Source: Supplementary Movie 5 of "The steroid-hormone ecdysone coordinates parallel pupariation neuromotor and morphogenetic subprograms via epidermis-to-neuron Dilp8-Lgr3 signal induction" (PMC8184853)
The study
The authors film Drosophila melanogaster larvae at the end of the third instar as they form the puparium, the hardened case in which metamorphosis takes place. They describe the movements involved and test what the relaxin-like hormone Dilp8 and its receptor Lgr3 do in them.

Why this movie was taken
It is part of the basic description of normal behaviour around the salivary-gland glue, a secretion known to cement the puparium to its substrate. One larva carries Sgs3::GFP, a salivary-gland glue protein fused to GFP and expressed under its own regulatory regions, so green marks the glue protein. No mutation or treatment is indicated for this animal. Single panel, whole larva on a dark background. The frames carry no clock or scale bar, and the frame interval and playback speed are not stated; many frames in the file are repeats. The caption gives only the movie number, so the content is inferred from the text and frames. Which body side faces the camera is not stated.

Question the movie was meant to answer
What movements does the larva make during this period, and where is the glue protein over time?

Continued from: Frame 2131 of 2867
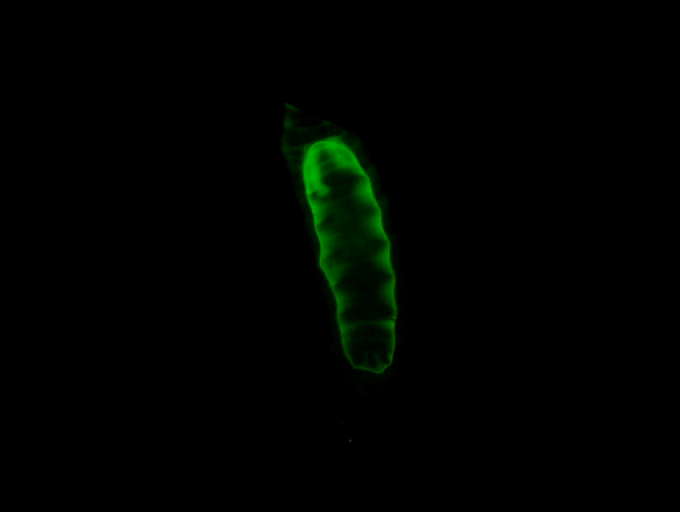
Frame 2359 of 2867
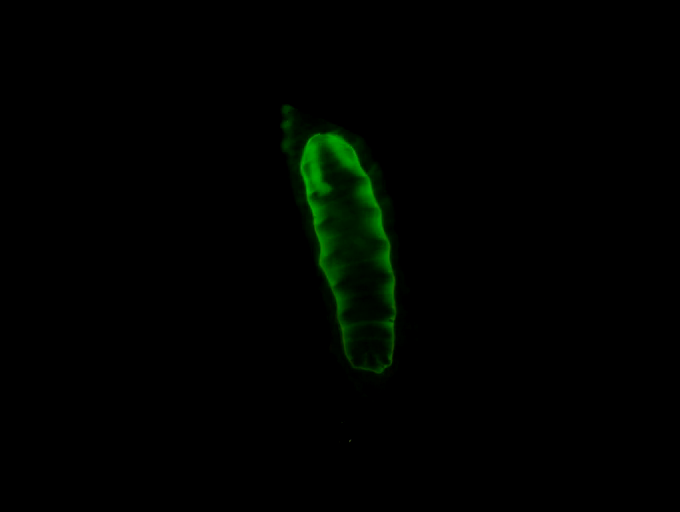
The larva stays almost motionless through about frame 2350, then its front end moves again while the trunk and tail keep their places. The hooked gland's rear end rocks slightly headward and back during the still phase, so small internal movements, perhaps of muscle or gut, continue beneath a fixed body outline.

By frame 2359 the glue film has advanced a little headward and bulged out on the hooked gland's side. The two glands now stand apart as straighter, slimmer strips around a darker midline, and the folds between them have faded. The anterior segments have probably flattened or extended, pressing down and displacing the glue between the glands, so the slimming need not mean emptying. This new wetting shows that glue is still mobile at the front; the unchanged rear margin could mean setting or simply no movement there.

A row of blurred bumps has appeared along the flank ahead of the film, probably cuticle folds as the lifted anterior segments contract or turn, although clinging glue is possible. The front of the head remains cut off by the fixed edge, so the mouth and any release there are out of view.

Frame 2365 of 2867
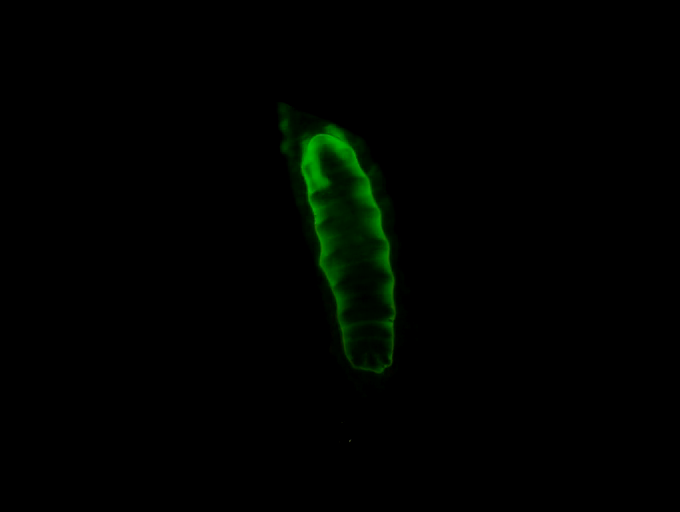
The larva lifts its front end again, reversing the brief anterior re-wetting described in my last note while the trunk and tail stay put. The film's front contracts from a broad shoulder to a narrower arch. Blurred Sgs3::GFP patches now lie beyond both sides of that arch, the larger one on the side opposite the hooked gland and probably the front of a gland inside the lifted body. The hooked gland's rear end moves slightly headward and a bright arch again joins the glands in front, as expected if anterior muscles pull the tissues forward and glue pools under the rising cuticle.

The visible part of the head shifts a little farther toward the flank, and the row of bumps changes shape while still visible, which favours cuticle folds over clinging glue. So quick a retreat shows that the anterior glue is still fluid; the unchanged rear margin leaves setting there unresolved. The patches are out of focus and the mouth is hidden, so fresh release is not shown.

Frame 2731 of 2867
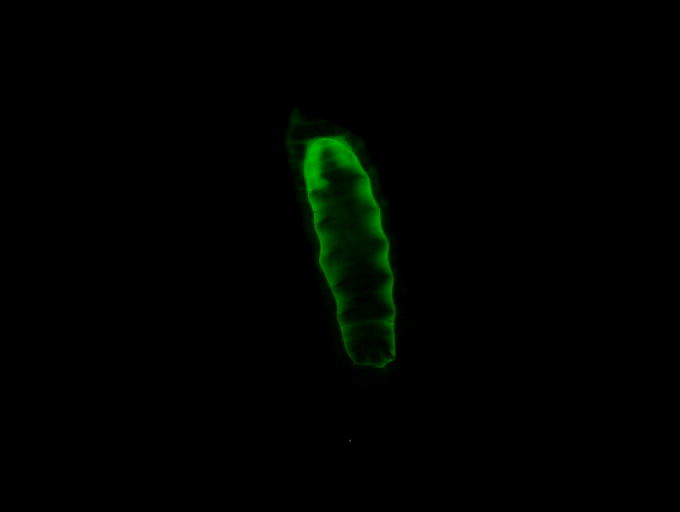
The larva slowly shortens, then partly relaxes and goes still in a slightly shorter shape. Through about frame 2487 the tail margin creeps headward by about 5% of body length while the film's front recedes a little and the hooked gland's rear end is drawn forward. The mid-trunk scallops hold their places, so longitudinal muscles are probably shortening the end segments around a well-anchored middle. No band travels along the trunk, so this resembles the earlier slow whole-body shortening but is about half as large. The tail and gland then slip back by about frame 2609, and the tail recovers only part of the distance. This shows that the rear glue can still yield, which my last two notes left open; it may nonetheless be thickening.

The dim part of the head draws back toward the midline and its blurred bumps give way to fine transverse lines, supporting cuticle folding as the front segments shorten. The patch beside the arch shrinks, reappears near frame 2491 at the height of the shortening, and is gone by about frame 2551, as expected if the lifted gland settles back over the glue. Both gland regions keep Sgs3::GFP; the mouth is out of view.

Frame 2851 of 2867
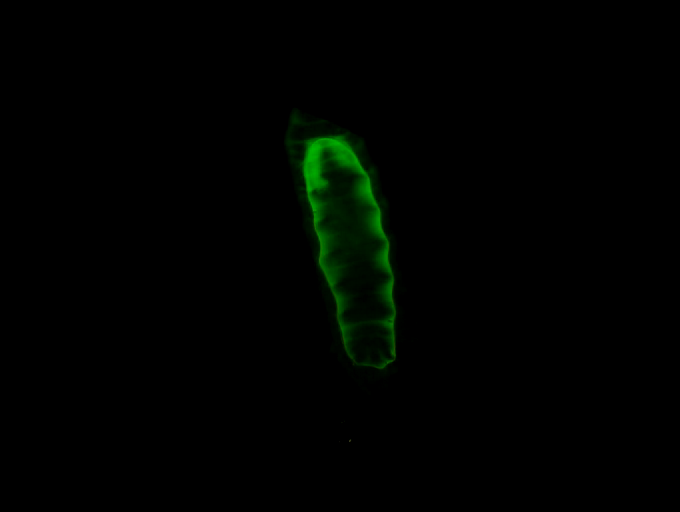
The larva holds its shortened shape without visible body-wall movement, while internal movement continues beneath the fixed outline. The rear end of the hooked gland slides slightly tailward until about frame 2791, then returns headward to nearly its starting place by frame 2851, whereas the scallops, tail edge and film front keep their positions. Gut or visceral movement, or weak muscle activity too small to shift the cuticle, probably rocks the gland, as in earlier still phases; the animal is therefore not wholly inert.

This posture may be close to the one the puparium will keep, but earlier pauses ended in renewed movement, and neither glue setting nor cuticle hardening can be read from Sgs3::GFP. Most of the glue outside the glands now lies along the trunk flanks and beneath the front, with a thin rim around the tail. Sgs3::GFP also persists in at least the hooked gland, so visible emptying remains incomplete near the movie's end.

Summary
The larva squeezes Sgs3::GFP-labelled glue from its paired salivary glands, then uses body-wall contractions to spread it between body and substrate. The glands hold the glue until about frame 136. At 141 it appears as a round patch at the mouth, covers the anterior trunk by 181, and lies under nearly the whole trunk by 313. From release to about frame 940 waves of contraction run repeatedly from behind the glands toward the tail, at intervals lengthening from about 40 to about 90 frames. The head is lifted out of the glue and dabbed back with many of them (first at 186). From about 426 the tail steps headward as successive waves reach the rear, moving about a quarter of the body length by 960. A stronger shortening follows (1041-1081), then one tail-to-head wave (1117-1189). After that no wave is seen: the larva is nearly still to 1549, shortens slowly with a sideways reach (1566-1771), settles by 1891, makes a brief front-end movement (2351-2366), shortens weakly (to 2487), then is still. Muscle contraction and capillarity probably move the glue; the film margin shows contact, not the full body outline.

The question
The movie answers most of it. Glue is in the glands (1), at the mouth (141), beneath the anterior body (193) and nearly the whole trunk (313, 403), then in a film that largely moves with the animal (853) and remains beneath the shortened body (2851). The movements are expulsion, rhythmic tailward waves, head dabbing, headward creep, one headward wave, then slow shortenings between pauses; this order broadly matches published descriptions of glue expulsion [PMC9409817]. Limits: the muscles are unseen, real durations are unknown, and bright gland regions overlap pooled glue. From about frame 661 a fixed straight edge cuts off the front of the head, and from about 740 the mouth is hidden, so late release and true head posture cannot be judged. Final glue setting and puparium hardening are not shown.

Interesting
1. The larva creeps headward during tailward waves, although such waves usually accompany backward crawling. The tail's steps coincide with wave arrival at the rear (426, 491, 568, 646, 716, 815, 940), so the shortening trunk probably drags the rear toward an anchored front. The timing is clear, the anchoring inferred. Side-view filming with muscle calcium imaging and substrate-force mapping would test it.

2. The glands narrow by roughly a fifth between release and frame 341, and the brightest gland area halves by about 490, then changes little. Most visible emptying may therefore happen early, with some glue retained to frame 2851. Wetting, overlying film and protein inside gland cells confound the amount. Dissecting timed animals and separating lumen from cell signal would measure it.

3. The tailward waves grow rarer and slower: they take about 25 frames to cross the trunk near 410 but about 60 near 900, before one wave runs the other way. Stiffening glue could load the muscles, or the central rhythm could wind down before switching state. The slowing is clear in frames; both causes are guesses. Imaging motor neurons with the glue present or absent, including in *dilp8* and *Lgr3* mutants, would separate them.

